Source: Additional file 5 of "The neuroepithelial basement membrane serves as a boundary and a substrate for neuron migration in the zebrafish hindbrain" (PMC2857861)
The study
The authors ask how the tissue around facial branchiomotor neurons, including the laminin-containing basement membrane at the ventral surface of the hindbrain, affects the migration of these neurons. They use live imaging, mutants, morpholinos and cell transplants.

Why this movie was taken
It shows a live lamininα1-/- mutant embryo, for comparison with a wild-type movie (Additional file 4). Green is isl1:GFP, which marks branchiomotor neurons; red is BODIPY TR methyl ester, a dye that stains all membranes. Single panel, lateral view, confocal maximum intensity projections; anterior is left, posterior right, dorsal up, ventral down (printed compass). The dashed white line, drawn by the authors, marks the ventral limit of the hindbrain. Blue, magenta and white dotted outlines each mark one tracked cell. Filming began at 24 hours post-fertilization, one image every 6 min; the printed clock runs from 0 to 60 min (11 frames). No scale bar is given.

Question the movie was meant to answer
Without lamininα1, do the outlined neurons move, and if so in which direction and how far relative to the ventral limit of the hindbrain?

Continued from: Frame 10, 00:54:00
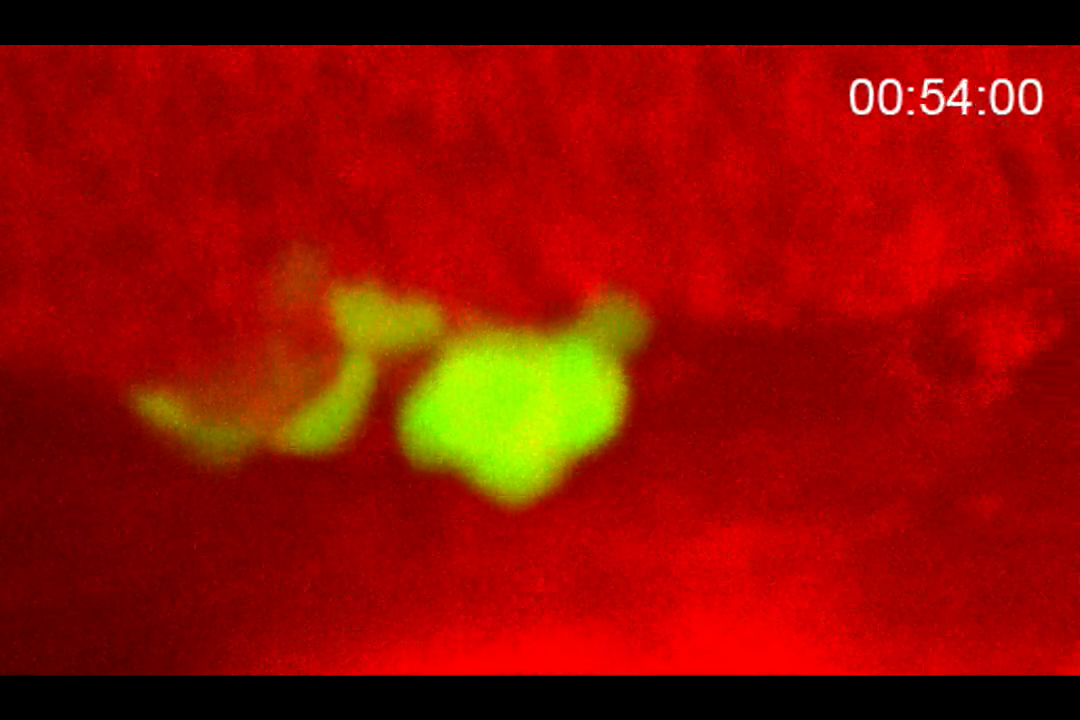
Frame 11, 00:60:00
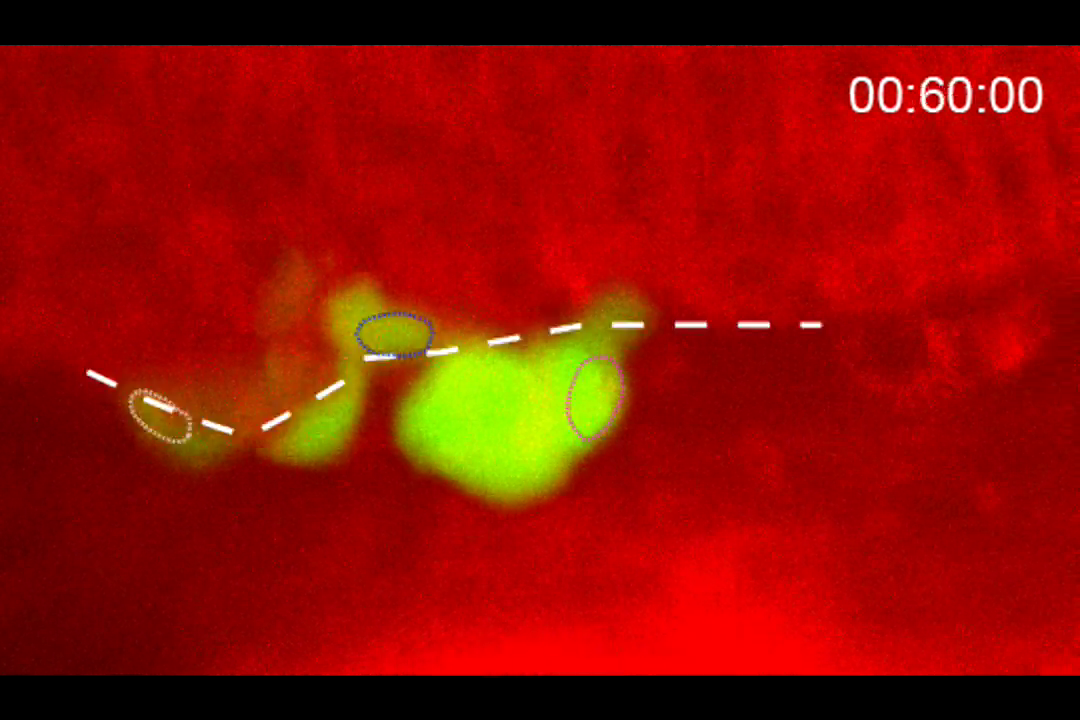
After an hour, no tracked neuron has migrated posteriorly to a new position as wild-type neurons do. The returning outlines place the magenta-outlined neuron at the posterior face of the mass, ventral to the hindbrain limit, and the blue-outlined neuron just dorsal to it, so the latter has not crossed. The white-outlined neuron lies at the anterior tip of its group, ahead of a dimmer GFP-positive part that the outline leaves out, and straddles a limit that the authors draw dipping ventrally between it and the blue-outlined cell. That dip supports my 48 min idea that bulging neuroepithelium moulds these neurons.

The spindle becomes shorter and rounder while the mass loses its ventral point, its front and rear faces barely moving. This fits local rounding and cohesion rather than directed migration. The GFP-negative ring posteriorly widens and shifts anteriorly far more than the neurons do, so non-neuronal tissue moves independently.

Over the hour, the BODIPY-stained tissue itself drifts anteriorly. Set against it, the white-outlined neuron has advanced by about one cell length, the magenta-outlined neuron has hardly moved, and the blue-outlined neuron has lagged by somewhat less than half its length while settling ventrally. Without lamininα1, the neurons probably lack effective containment and guidance, although this movie alone cannot separate those roles.

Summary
In zebrafish, facial branchiomotor neurons normally migrate posteriorly from rhombomere 4 close to the laminin-rich ventral basement membrane. In this lamininα1 mutant, most isl1:GFP-positive neurons already lie ventral to the hindbrain limit at 0 min, so the movie does not show how they got out. Over the next hour all of them shift anteriorly, but so does the BODIPY-stained tissue, steadily, and the wild-type comparison movie shows a similar anterior tissue drift while its magenta-outlined neuron moves posteriorly against it. Allowing for drift, the packed mass, with the magenta-outlined neuron at its posterior face, stays together and essentially keeps its place. The white-outlined neuron outpaces the tissue, in bursts (clearest at 6, 24, 30, 48 and 54 min). The dimmer dorsal-posterior neuron changes between pointed (12, 36 min) and rounded (18, 42-48 min) without clear posterior progress. By 48 min, slender anterior neurons cup a bulge with little GFP and hindbrain-like BODIPY staining. Laminin probably supports containment and guidance, though neither is isolated here.

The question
Partly answered. The outlined frames (0, 30 and 60 min) show all three neurons displaced anteriorly in the field of view, none posteriorly, but much of this is tissue drift. The white-outlined neuron moves about two of its outline lengths, roughly one more than the tissue above it, from just beneath the limit to straddling it as drawn. The magenta-outlined neuron moves about one and a half outline widths, as far as the tissue around it, so it shows no clear migration, and it stays well ventral to the limit. The blue-outlined neuron moves a little over half an outline length anteriorly, less than the tissue, so it lags slightly posteriorly relative to the hindbrain. It also moves about one outline height ventrally, a third or so of it shared with the tissue, and comes to lie against the limit without crossing. Absolute distance is unknown because there is no scale bar. Drift is uneven and only approximately measured, and depth and a redrawn limit add uncertainty, so even the white-outlined neuron's lead could be passive.

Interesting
1. The anterior neurons form a cup around GFP-poor tissue at 48 min, and the drawn limit dips there at 60 min. BODIPY staining inside the cup matches the hindbrain, so neuroepithelium may be herniating through weakened basement membrane and moulding the neurons. Moderate confidence in the shape, low in the cause. Test with laminin staining and three-dimensional imaging of mosaic membrane-labelled cells.

2. The packed mass holds together and rides with the tissue while the white-outlined neuron draws farther away. Neurons in the mass may adhere to each other more than to their surroundings, while those at the limit find something to move on. Moderate confidence in cohesion, low in mechanism. Test by disrupting cadherins in mosaic neurons, since Cadherin-2 is needed in these neurons for their normal collective migration (PMC5055392), and tracking them against labelled nuclei of surrounding tissue.

3. The dimmer dorsal-posterior neuron repeatedly tapers and rounds without clear posterior progress. It may retain protrusive activity but lack traction, or be deformed by neighbours. Low confidence. Test with an actin reporter in single neurons, and by transplanting mutant neurons into wild-type hindbrain to see whether migration returns.

